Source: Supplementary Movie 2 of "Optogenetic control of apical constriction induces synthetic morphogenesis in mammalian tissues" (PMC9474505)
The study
The authors built OptoShroom3, a light-controlled split version of Shroom3, a protein that recruits ROCK, an activator of actomyosin, to apical junctions. Blue light makes the two halves (GFP-NShroom3-iLID and SspB-mCherry-CShroom3) bind each other. They test what switching it on does to mammalian epithelial cells and tissues.

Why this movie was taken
It is part of the basic characterization of the tool in single cells. A monolayer of MDCK (dog kidney epithelial) cells stably expressing both halves is filmed live by confocal microscopy at 37 °C. One cell is stimulated with a 488 nm laser in three rounds of about 10 min, separated by rest periods; white polygons mark the stimulated area when shown. The grey signal is iRFP-CAAX, a plasma membrane label. Left panel: apical slice; right panel: basal slice of the same field, about 5 µm lower. The printed clock runs from 0 to 68 min. Scale bar 10 µm.

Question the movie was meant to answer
Does the outline of the stimulated cell change at the apical or basal level during light and rest periods, and how does it behave over repeated rounds?

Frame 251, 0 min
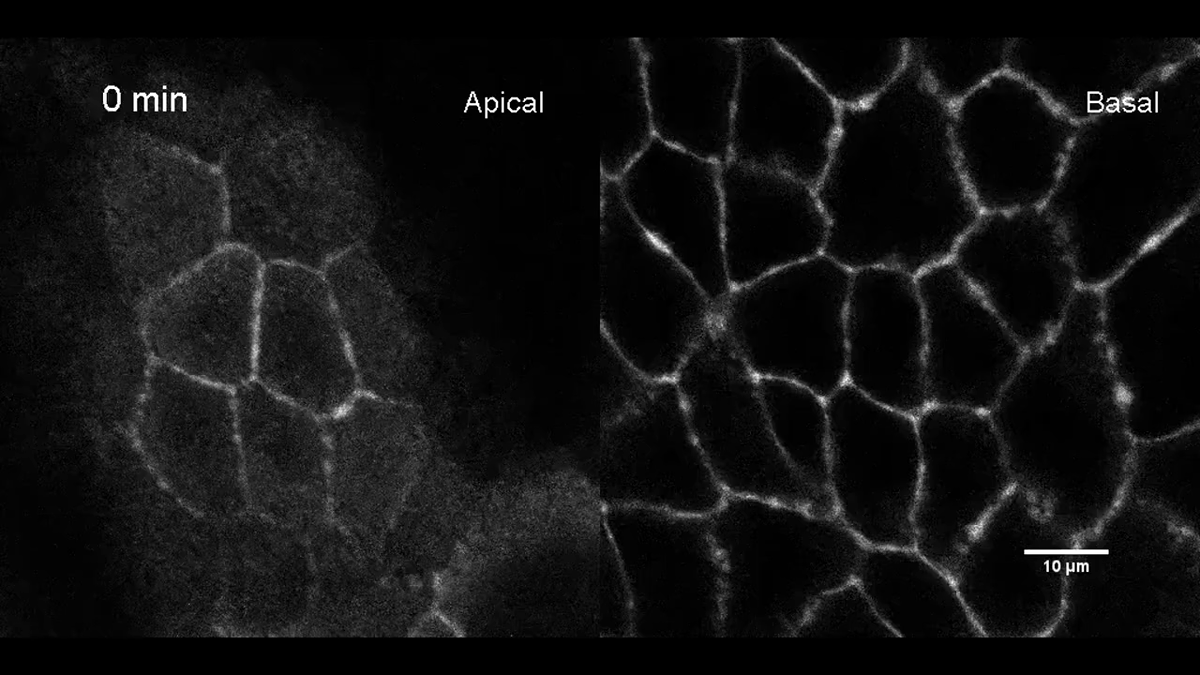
MDCK cells form a polarized sheet in which each cell is held to its neighbours by a belt of apical junctions lined with actomyosin, while lateral membranes run down to the substrate. In epithelia generally, Shroom3 brings ROCK to that belt; ROCK raises myosin II activity, and the belt tightens. Here the protein is split: the NShroom3 half carries the actin-binding region and the CShroom3 half the ROCK-binding region, so blue light should rebuild the link, and darkness should let it fall apart as iLID relaxes. The experiment asks whether one cell can shrink its apex against the pull of its neighbours, whether its base follows, and whether it recovers each time.

No stimulation area is marked yet, so this is the baseline, and the far-red membrane label can be imaged without triggering iLID. The cells are polygonal, with continuous, straight to gently curved contacts meeting mostly at three-way vertices, as expected when tensions are roughly balanced; no apex looks pinched. The basal slice cuts lateral membranes across the whole field, whereas the apical slice catches sharp junctions only in a central group, whose faint haze is probably apical membrane. Those cells evidently stand taller than their neighbours, so only there can both levels be compared.

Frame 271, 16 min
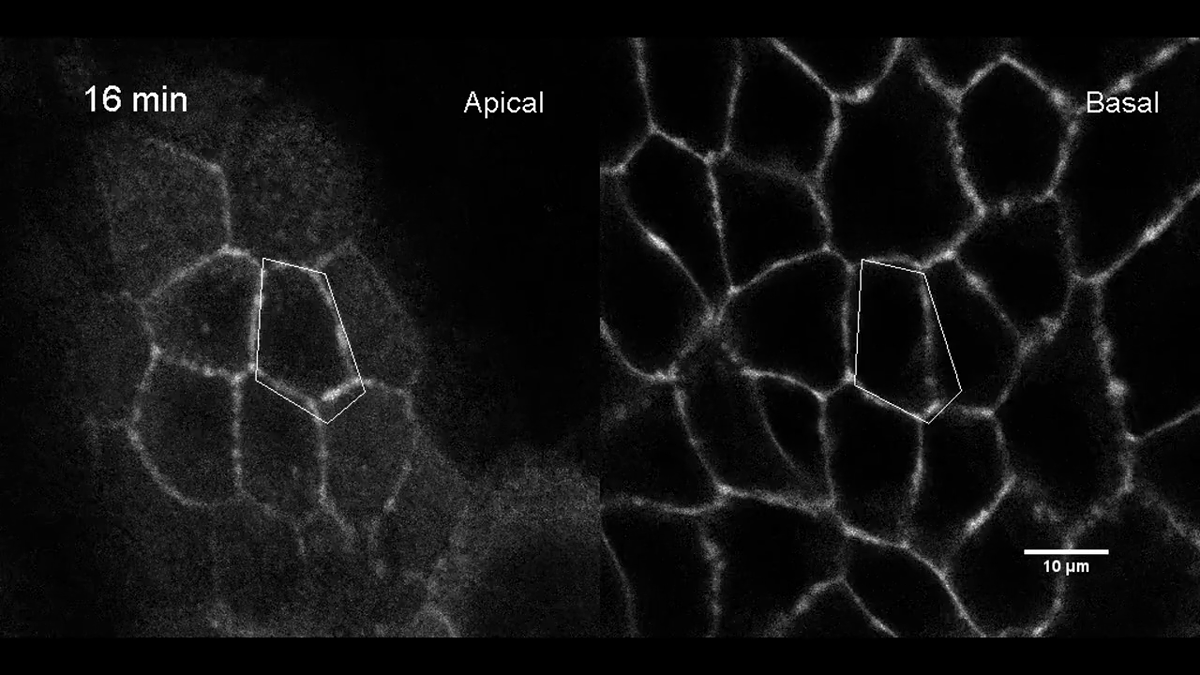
The stimulated cell is constricting its apex. The sheet held its shape through about 8 min of rest; illumination is marked from 10 min, when the apex still covered about 170 µm², and by 16 min that has fallen by roughly a sixth, to about 142 µm². Within minutes, then, the rejoined Shroom3 halves probably recruit ROCK and tighten the junctional myosin belt.

The constriction is lopsided. The lower and right-hand contacts move inward by 1–2 µm and the two lower neighbours' apices occupy the vacated space, whereas the left contact stays in place but shortens by about 2 µm. The left neighbour's apex also shrinks by about a tenth, so either tension or some light and rejoined Shroom3 at the shared border probably reaches beyond the marked cell.

The base does the opposite: it widens from about 146 to 160 µm² over the same minutes, presumably because contents squeezed from the apex push the lateral membranes outward lower down. More junctions of surrounding cells now enter the apical slice, so some focal shift is possible, but one shift would not readily narrow this cell above while widening it below.

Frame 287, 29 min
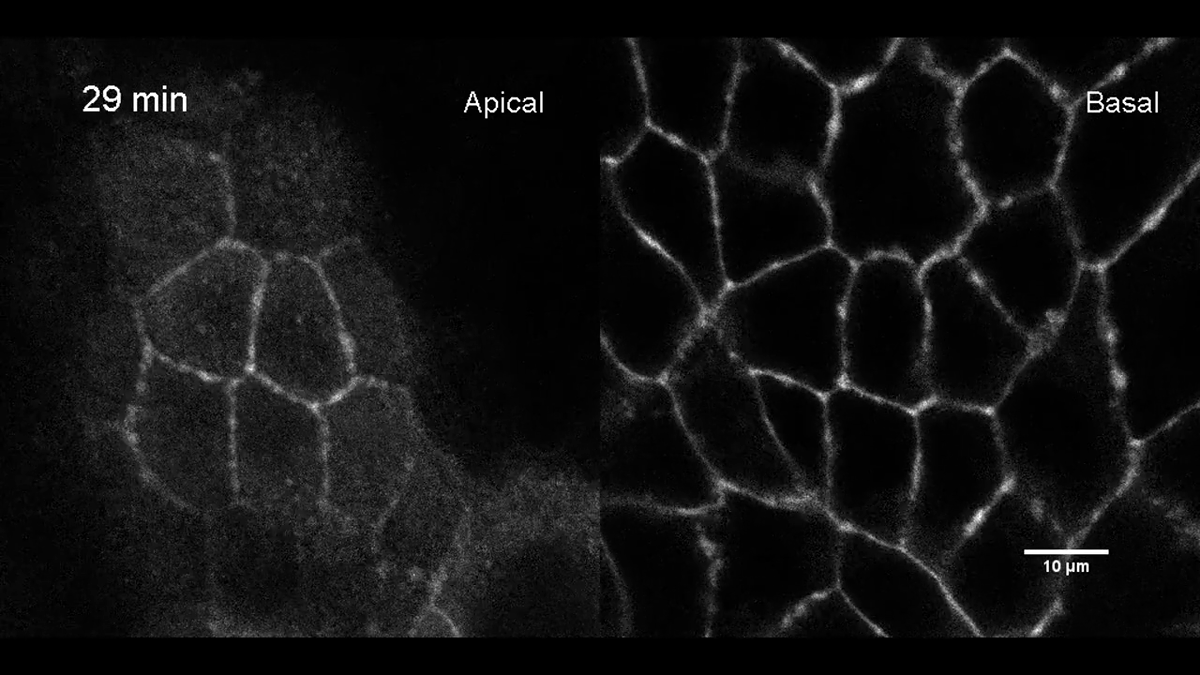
The stimulated cell finishes constricting and then re-expands its apex once the light is off. The stimulation outline is last shown at 19 min, and the apex is smallest at 20–21 min, about 131 µm², nearly a quarter below its size before light. It begins to open by 22–23 min and reaches almost 160 µm² by 29 min, so about 70% of the lost area returns. The lower corner moves back only about 0.5 µm; the left contact lengthens by more than 1 µm and the apex widens.

In HeLa cells iLID recruitment falls with a half-time near 20 s in darkness (PMC10393062), so the slower recovery probably reflects ROCK leaving, myosin being dephosphorylated and the junctional belt yielding to the stretched neighbours. The left neighbour's apex reopens in step.

The cell's base peaks at about 166 µm² while the apex is tightest, then narrows to about 159 µm², still wider than before light. Apex and base therefore change in opposite directions, as expected if a cell of roughly fixed volume is squeezed at one end. Neighbouring junctions fade from the apical slice again, so some focal shift persists, but it would not readily explain this opposition.

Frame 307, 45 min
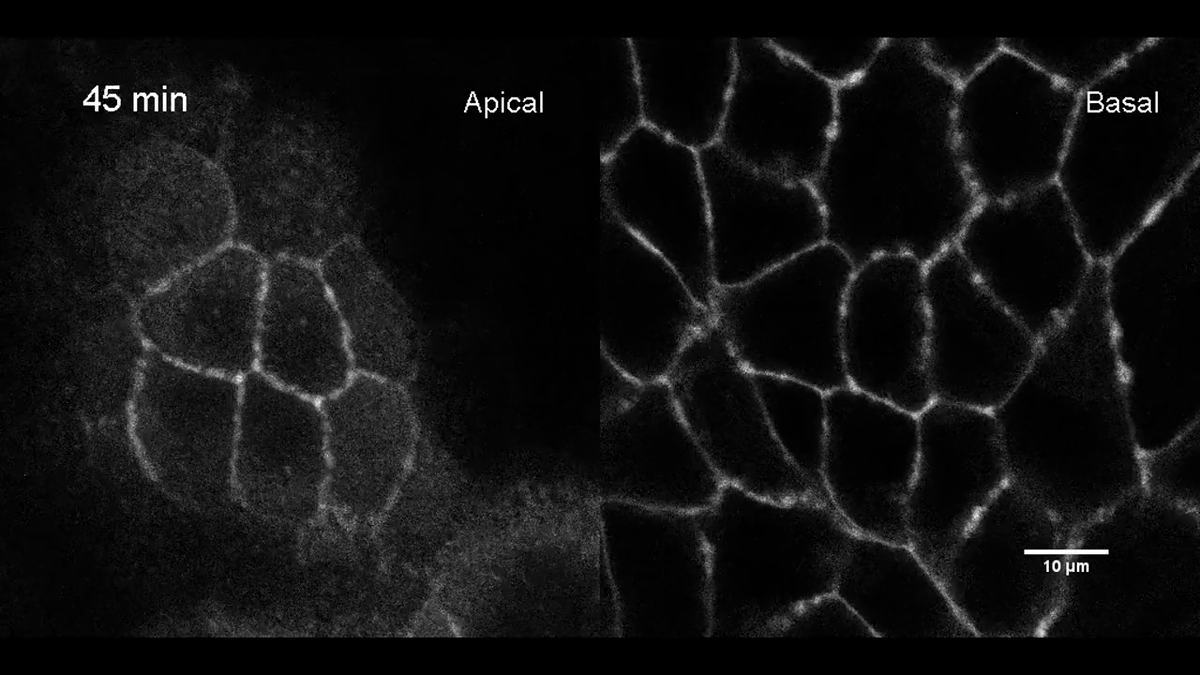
The stimulated cell has tightened its apex a second time and is now partway through relaxing. When the outline returns at 30 min, the apical contacts sit where they were at 29 min, already inside the marked area, so incomplete recovery and slight drift both contribute to that gap. From there the lower and right-hand contacts retreat about another 1 µm by 37 min and apical area falls by a fifth, from about 158 to 127 µm², then holds, suggesting that myosin tension soon balances the neighbours' resistance. The outline is gone by 40 min; the apex stays tight to 41 min, then regains a little over half of the loss by 45 min.

The same contacts yield again, so the lopsidedness probably lies in the cell's junctions or surroundings. Repeatability argues that the Shroom3 link can be rebuilt and ROCK re-engaged.

The base again mirrors the apex: it widens from about 159 to 175 µm² by 41 min and narrows to about 164 µm² by 45 min. Contents displaced from the apex would produce this. Neighbouring cells' junctions sharpen while the left and lower neighbours' apical haze dims, so local height or focus may also be changing.

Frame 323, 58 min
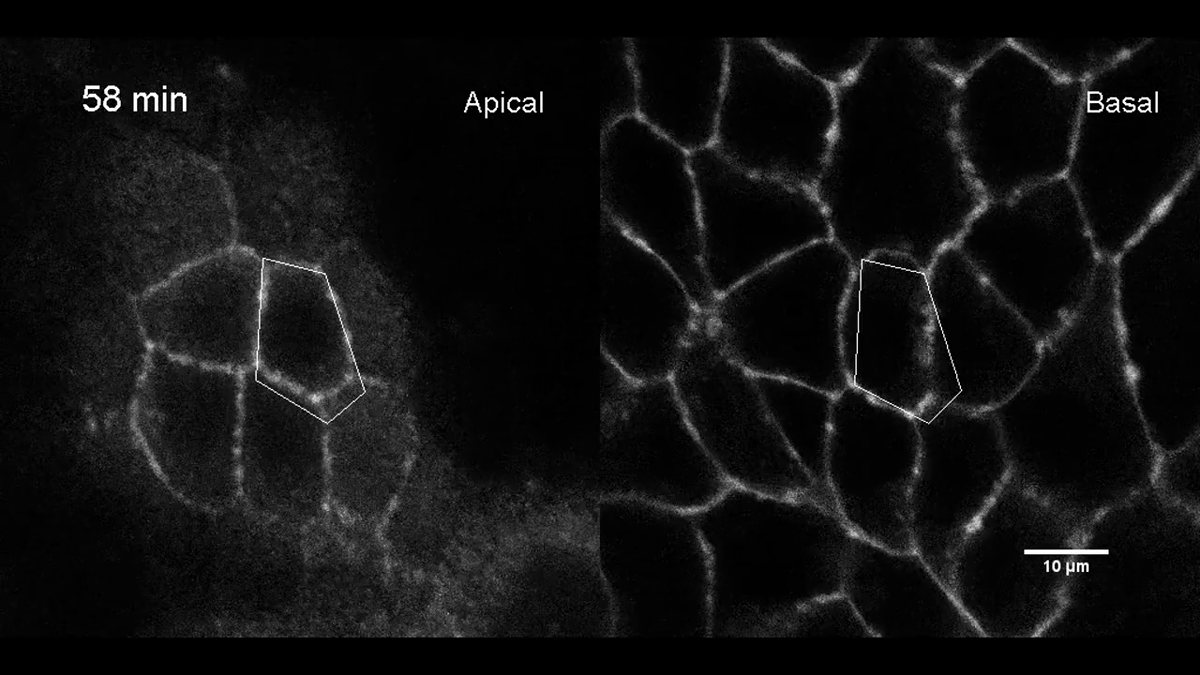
The stimulated cell stops re-expanding during the rest, then responds to a third round of light with a weaker apical constriction. Its apex reaches about 151 µm² by 48 min and levels off. When the outline returns at 50 min, the lower corner already lies about 2.5 µm inside the marked area, an offset left by incomplete relaxation plus drift. The apex then loses about 10%, reaching roughly 136 µm² by 55 min, and holds to 58 min. The corner itself retreats only about 0.5 µm, close to the sheet's drift, so the loss of area is the firmer sign. The vertex joining the two left neighbours and the lower neighbour rises by about 0.7 µm, which could mean that tension is reaching beyond the cell's own border, or drift.

The apex starts this round smaller than before the second and stops slightly larger than it did then. It may be nearer its limit, or neighbours may resist more; less rebuilt Shroom3 is also possible.

The cell's base widens slightly during light, by about 3–5%, so the opposite movement of base and apex recurs in weaker form.

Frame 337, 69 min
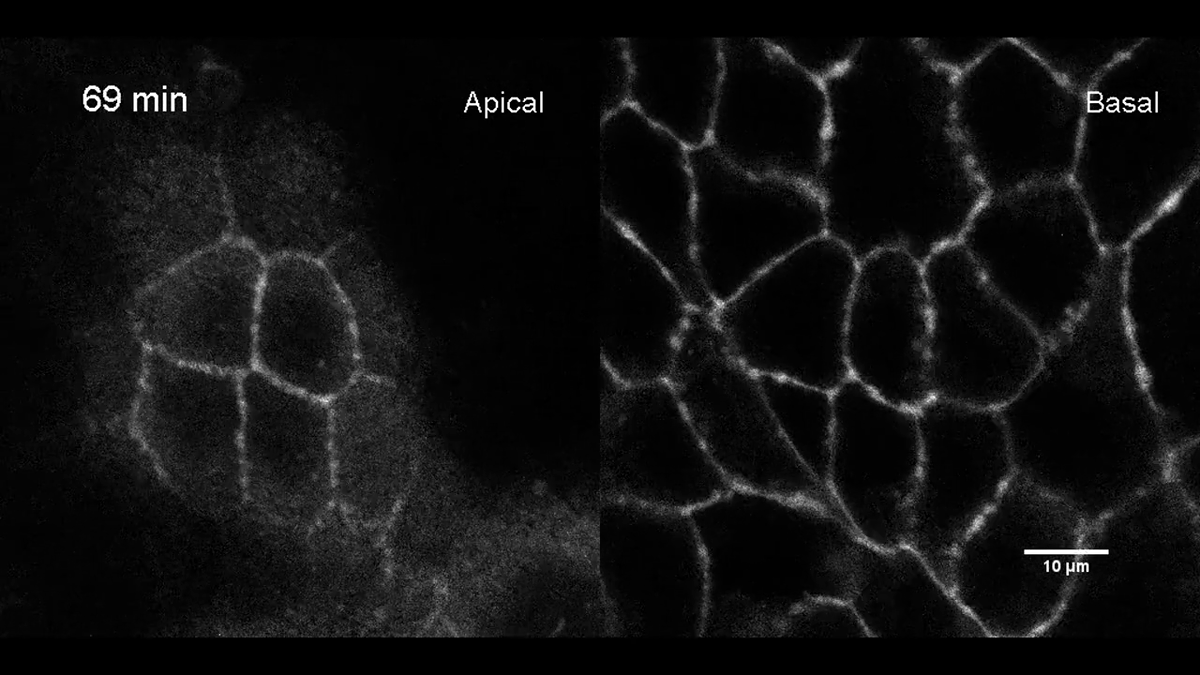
With its third round of light over, the stimulated cell is relaxing its apex again, mostly sideways. The stimulation outline is still shown at 59 min; the apex is tightest at 60–61 min, about 133 µm², and has begun to open by 62 min. By 69 min it reaches about 164 µm²: the lower corner and right-hand contact have spread outward by about 1–1.5 µm, while the left contact holds its place. The lower border loses its angular look and the apex becomes rounder, as expected if myosin tension on the belt falls and the neighbours' pull reasserts itself. The delay of about two minutes again suggests that ROCK and myosin shut down more slowly than iLID reverts.

The lower corner scarcely moves back toward the lower neighbours, so recovery looks incomplete there, although drift contributes; junctions may have remodelled.

The cell's base narrows as the apex opens, from about 169 to 156 µm². That is the third time the two levels have moved oppositely, which supports displacement of cell contents between them rather than a base that ignores the stimulus.

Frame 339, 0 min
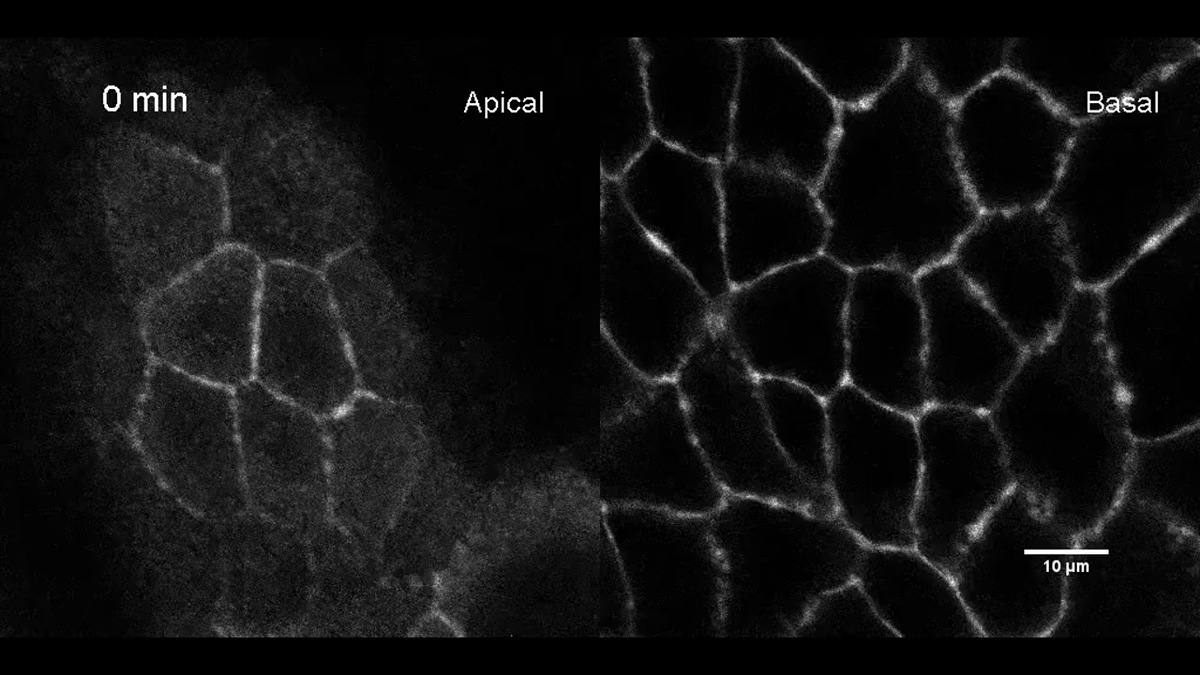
The sheet does not jump back in one step here: the clock returns to 0 min, so the movie is repeating its baseline, and comparing it with 69 min shows the net result of three rounds. The stimulated cell's apex ends close to its starting size, about 164 against 168 µm², but in a different shape. Its lower corner finishes about 2 µm away from its original place, but the vertex below the left contact shifts by about 1.3 µm the same way, so most of this is sheet movement and the true deficit is probably 1 µm or less. The originally straighter upper and right-hand contacts end bowed outward, consistent with relaxed or remodelled junctions.

Beneath its light-timed pulses the base also drifts: it ends roughly 5% larger and its upper contact arches outward by about 2 µm. Distant, unstimulated cells also change their basal contacts and outlines, so ordinary MDCK rearrangement probably contributes. Constriction is therefore apical and largely reversible, while the base responds in the opposite sense, by widening.

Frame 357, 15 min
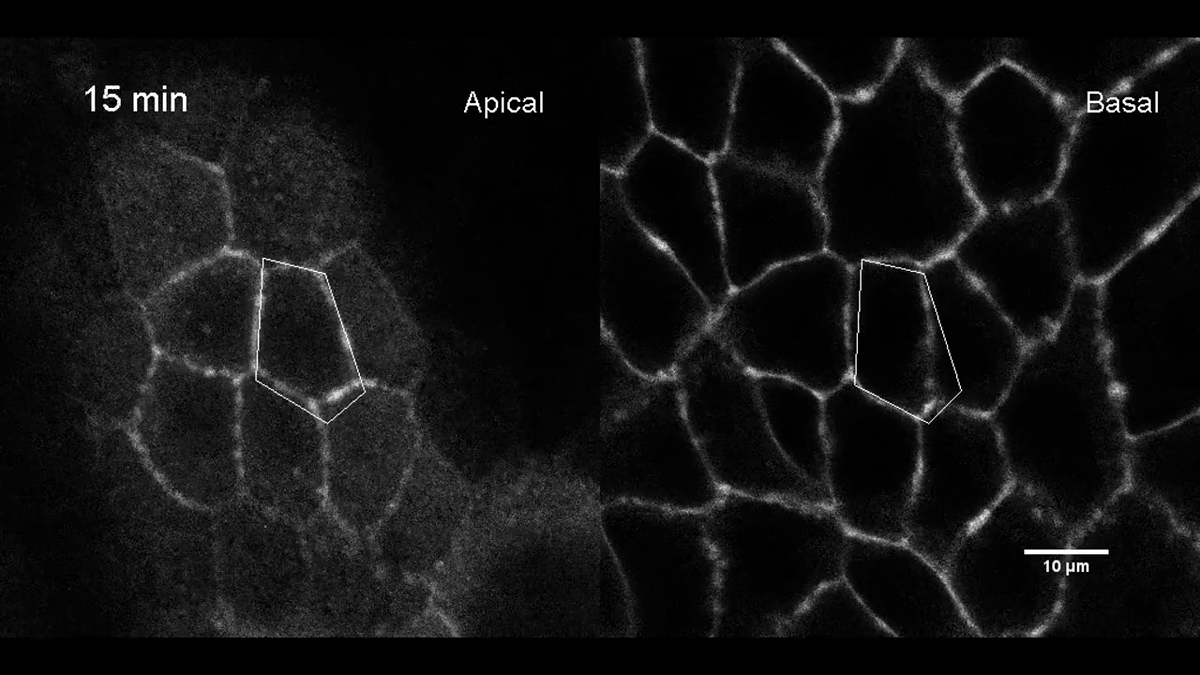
The stimulated cell goes from rest into its first apical constriction, but this is the opening sequence replayed, so it adds no independent evidence of a fourth response. It does clarify the order of events. The apex keeps its overall outline through 8 min of rest and still nearly fills the marked area at 10 min. Its area has fallen by nearly a tenth by 12 min and about a sixth by 15 min, when the lower corner is roughly 2 µm from its starting place, with some drift included. iLID binds within seconds of blue light (half-time about 5 s in HeLa cells, PMC10393062), so the minutes-long shortening probably reflects ROCK recruitment, myosin activation and slow yielding of the attached neighbours.

The short lower-right contact is already bright at 0 min, before any light, so its brightness is no sign of tension; CAAX reports membrane, not myosin.

The cell's base begins to widen as soon as the apex narrows, from about 146 µm² at 10 min to 151 at 12 and 158 at 15 min. With no visible lag between levels, contents pushed down from the apex explain this more simply than a separate basal programme.

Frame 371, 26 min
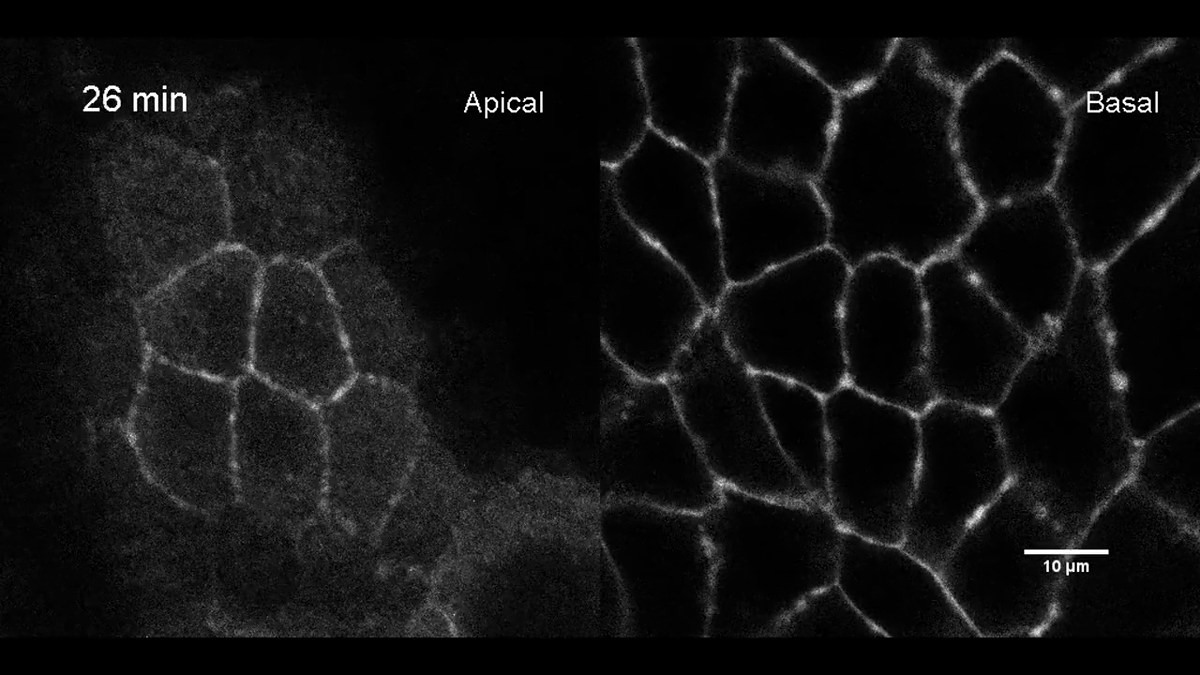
The stimulated cell reaches the peak of its first apical constriction and then relaxes in darkness, in a replay that gives better timing but no new response. The apex is still tightening at 15 min, at about 144 µm²; it reaches 131 µm² at 20–21 min and is back to 154 µm² by 26 min. The outlines at 15 and 26 min, only modestly different in size, therefore capture opposite phases, one with myosin tension probably rising and one with it falling. The lower corner moves little in either phase, about 0.5 µm; the right-hand vertex and upper border do more of the late yielding.

The stimulation outline is still shown at 19 min and gone at 20 min. Re-expansion is visible by 22–23 min, so the lag is only two to three minutes, plausibly the time for ROCK and myosin activity to decay.

The cell's base holds its lower corner but is widest, about 166 µm², while the apex is tightest, and has begun to narrow by 24–26 min. At the peak the cell is clearly broader below than above, the reverse of its resting shape.

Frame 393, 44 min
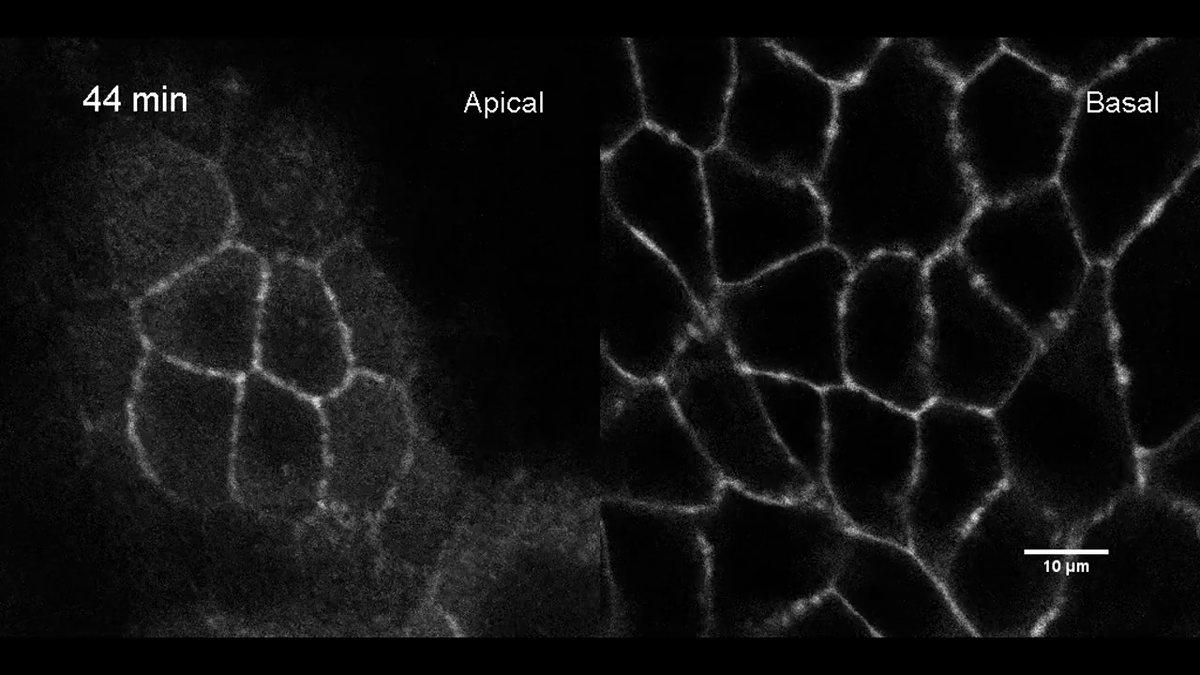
The stimulated cell runs through its second constriction and starts to relax, a replay that adds timing but no new response. Its apex finishes recovering by 29 min, is already smaller within a minute or two of light returning at 30 min, and nears its smallest size by 35–38 min. Across its lower half it shrinks from about 12.5 to 10.5 µm, then holds, as if the myosin belt probably meets matching resistance from its neighbours. The stimulation outline is gone by 40 min with the apex still tight; by 44 min roughly half the lost width is back, fitting the slow decay expected of ROCK and myosin activity.

Neighbouring apical vertices also shift by 1 µm or more alongside the lower corner, so the loss of width and area is firmer evidence of constriction than the corner's position. The left neighbour's apex narrows with the light and reopens by 43–44 min, so the response is not confined to the marked cell.

The cell's base broadens by nearly a tenth as the apex tightens, peaks at 40–41 min and is narrowing again by 44 min. Cytoplasm pushed downward would explain that; the neighbours' bases show no such widening pulse.

